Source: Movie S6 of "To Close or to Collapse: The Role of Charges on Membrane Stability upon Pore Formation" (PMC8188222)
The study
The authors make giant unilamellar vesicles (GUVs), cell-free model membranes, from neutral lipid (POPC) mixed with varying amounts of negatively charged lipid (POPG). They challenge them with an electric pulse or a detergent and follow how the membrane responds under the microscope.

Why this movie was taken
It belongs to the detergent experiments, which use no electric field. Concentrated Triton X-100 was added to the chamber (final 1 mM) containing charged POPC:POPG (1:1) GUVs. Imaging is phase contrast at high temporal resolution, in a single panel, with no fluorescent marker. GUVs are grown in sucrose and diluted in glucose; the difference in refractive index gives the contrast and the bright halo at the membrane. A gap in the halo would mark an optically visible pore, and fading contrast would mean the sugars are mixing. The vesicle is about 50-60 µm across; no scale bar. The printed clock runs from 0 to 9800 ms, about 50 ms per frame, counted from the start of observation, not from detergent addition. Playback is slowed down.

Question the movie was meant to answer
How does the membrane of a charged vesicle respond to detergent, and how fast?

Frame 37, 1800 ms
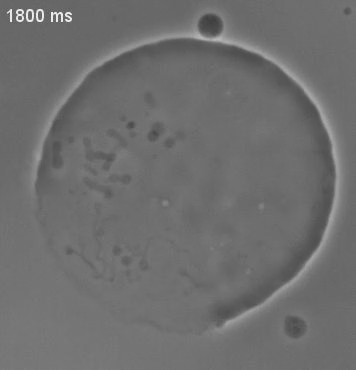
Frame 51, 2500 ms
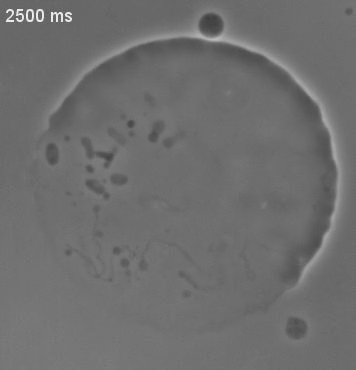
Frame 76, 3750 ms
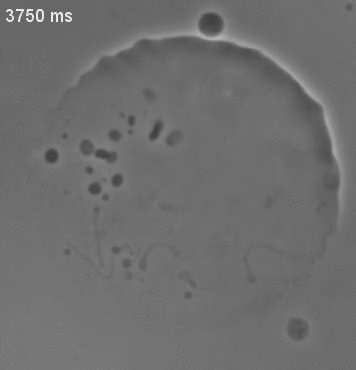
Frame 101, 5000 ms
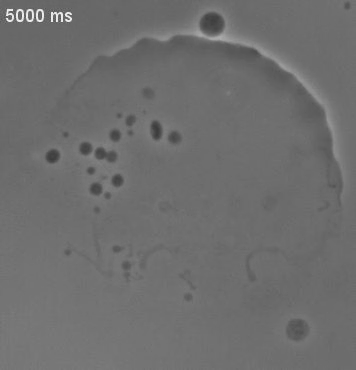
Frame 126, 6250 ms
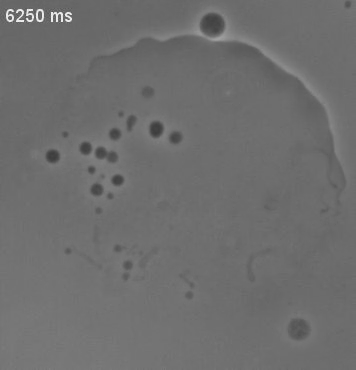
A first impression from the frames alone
Buds stay almost fixed after the bilayer that carried them has visibly gone. By about 3750 ms the rim contour beside these buds has mostly vanished. Yet until 9800 ms both the 2 µm buds and the 1 µm beads keep their mutual pattern and drift by only a few tenths of a micrometre. From the Stokes-Einstein relation, a free 2 µm sphere in dilute sugar has a diffusion coefficient of about 0.2 µm²/s, so it should wander about 2 µm in that time, and smaller beads farther. The buds are therefore probably held by something that phase contrast does not show: a remaining lower membrane patch, an adherent bilayer on the chamber floor, or a network of lipid and detergent tubules. This would change the reading of the burst from loss of the whole sheet to opening of one part of the vesicle, and it weakens bud immobility as evidence against retraction.

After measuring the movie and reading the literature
Seemingly fixed buds: unreliable clock and scale
After one detergent-burst vesicle loses its outline, its small buds jiggle far less than the printed clock predicts, but they move independently and the larger ones move less, much like two vesicles outside, and the paper's conflicting time and size scales could explain most of the shortfall.

What cannot be settled first: the true pixel size and frame interval are not available, no membrane label exists in this movie, and mobility before and after lip passage cannot be compared because the objects are still changing shape. The cause is therefore inferred, from one vesicle.

When Triton opens this vesicle, the halo disappears over the lower left and worm-like structures there round up into spheres. The first reader saw these keep their pattern for seconds and concluded that something unseen must hold them.

The small displacement is real. With the caption's vesicle size and the printed clock, the buds diffuse at about 5% of the free rate. Planted buds moving at the free rate were recovered, so the tracker is not blind.

The motion is not that of pinned objects. Of 18 objects, 16 have displacement exponents within the free-walk range and none fall below it; 14 close pairs move independently. Larger objects move less: the slope on radius is -1.22, interval -1.87 to -0.67, for all 20. Against this reading, the eight large buds alone show no clear trend, and three of 18 objects miss a shared line. Two vesicles outside the sheet have diffusion times radius of 0.032 and 0.096, around the inside mean of 0.071 px³/frame, but they differ threefold and only the second is clear of the rim. Beads did not speed up as tubules faded.

A shortfall shared inside and outside suggests calibration, and the calibrations do conflict. Fig. 5B's bar makes the vesicle about 93 µm, not 50-60. By eye, the figure's 0.2, 1.2 and 2.7 s panels match frames about 1, 4 and 6-8 s after the pore on the printed clock. The caption puts the pore at 12.5 ms, the clock near 1200 ms. With figure bar and figure timing mobility is 0.6-1.3 of free; other combinations give 0.24, 0.14 or 0.05. The Stokes-Einstein argument therefore cannot carry the reader's conclusion, nor can free motion be proved.

Residual membrane may still exist. Texture persists in the former disc, though it was stronger before the burst. In labelled Movie S7 a cap remains under buds 11 s after the pore, as Fig. 5C already shows. A fluid sheet or loose tethers that only slow the buds is not excluded, since tethered vesicles can also show size-dependent mobility.

Conclusion: small drift confirmed, rigid fixing rejected for this vesicle, anchoring not supported. Absolute rates from this movie need a confirmed scale and clock.

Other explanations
(a) Rigidly pinned, or one solid network: about 5%. Against: 0 of 18 exponents below the free range, 14 close pairs uncorrelated.
(b) Fluid residual sheet or loose tethers that slow but do not pin: about 30%. For: mottled texture stays in the former disc to frame 191 (SD 0.99, 0.34 outside) and S7 shows a labelled cap. Tethered vesicles can also show size-dependent mobility, so scaling cannot exclude this. Against: the texture was stronger before the burst (1.57), so it is not specific; outside satellites are not clearly freer; bead mobility is unchanged as tubules fade.
(c) Floor drag alone: about 5%. Plain wall drag should not give 20-fold slowing (established knowledge, not tested).
(d) Tracking or compression freezing the motion: tracking rejected by planted buds; recompression not tested.

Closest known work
PMC8188222 (opened; source) is nearest: same event, residual tubes and a residual labelled cap in Fig. 5C; no mobility analysis. What is left as new is only the tracking and the calibration conflict, a caution and not a biological finding.
PMC10919074 (opened at passages): charged GUV bursting under a pulse; no bud tracking or detergent burst in those passages.
PMC8517973 (opened at passages): tethered vesicles on a supported bilayer with size-dependent mobility; nanoscale, no bursting.
PMC6081385 (search result only): nanotubes in charged electroformed GUVs.

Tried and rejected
Before/after lip comparison: not possible, shapes change. Dot at top edge as a free reference: clipped, apparent D erratic. Tubule fading releasing beads: no change. Texture as proof of a sheet: not specific. Pixel-based panel matching: figure pixels not in the sandbox, so by eye. S7 cap tracks: two jumped. First radius list: partly estimated; replaced by measured sizes, conclusion unchanged but slope less exact than the earlier -0.99. Size scaling within large buds alone: none found, n = 8 over a narrow range.

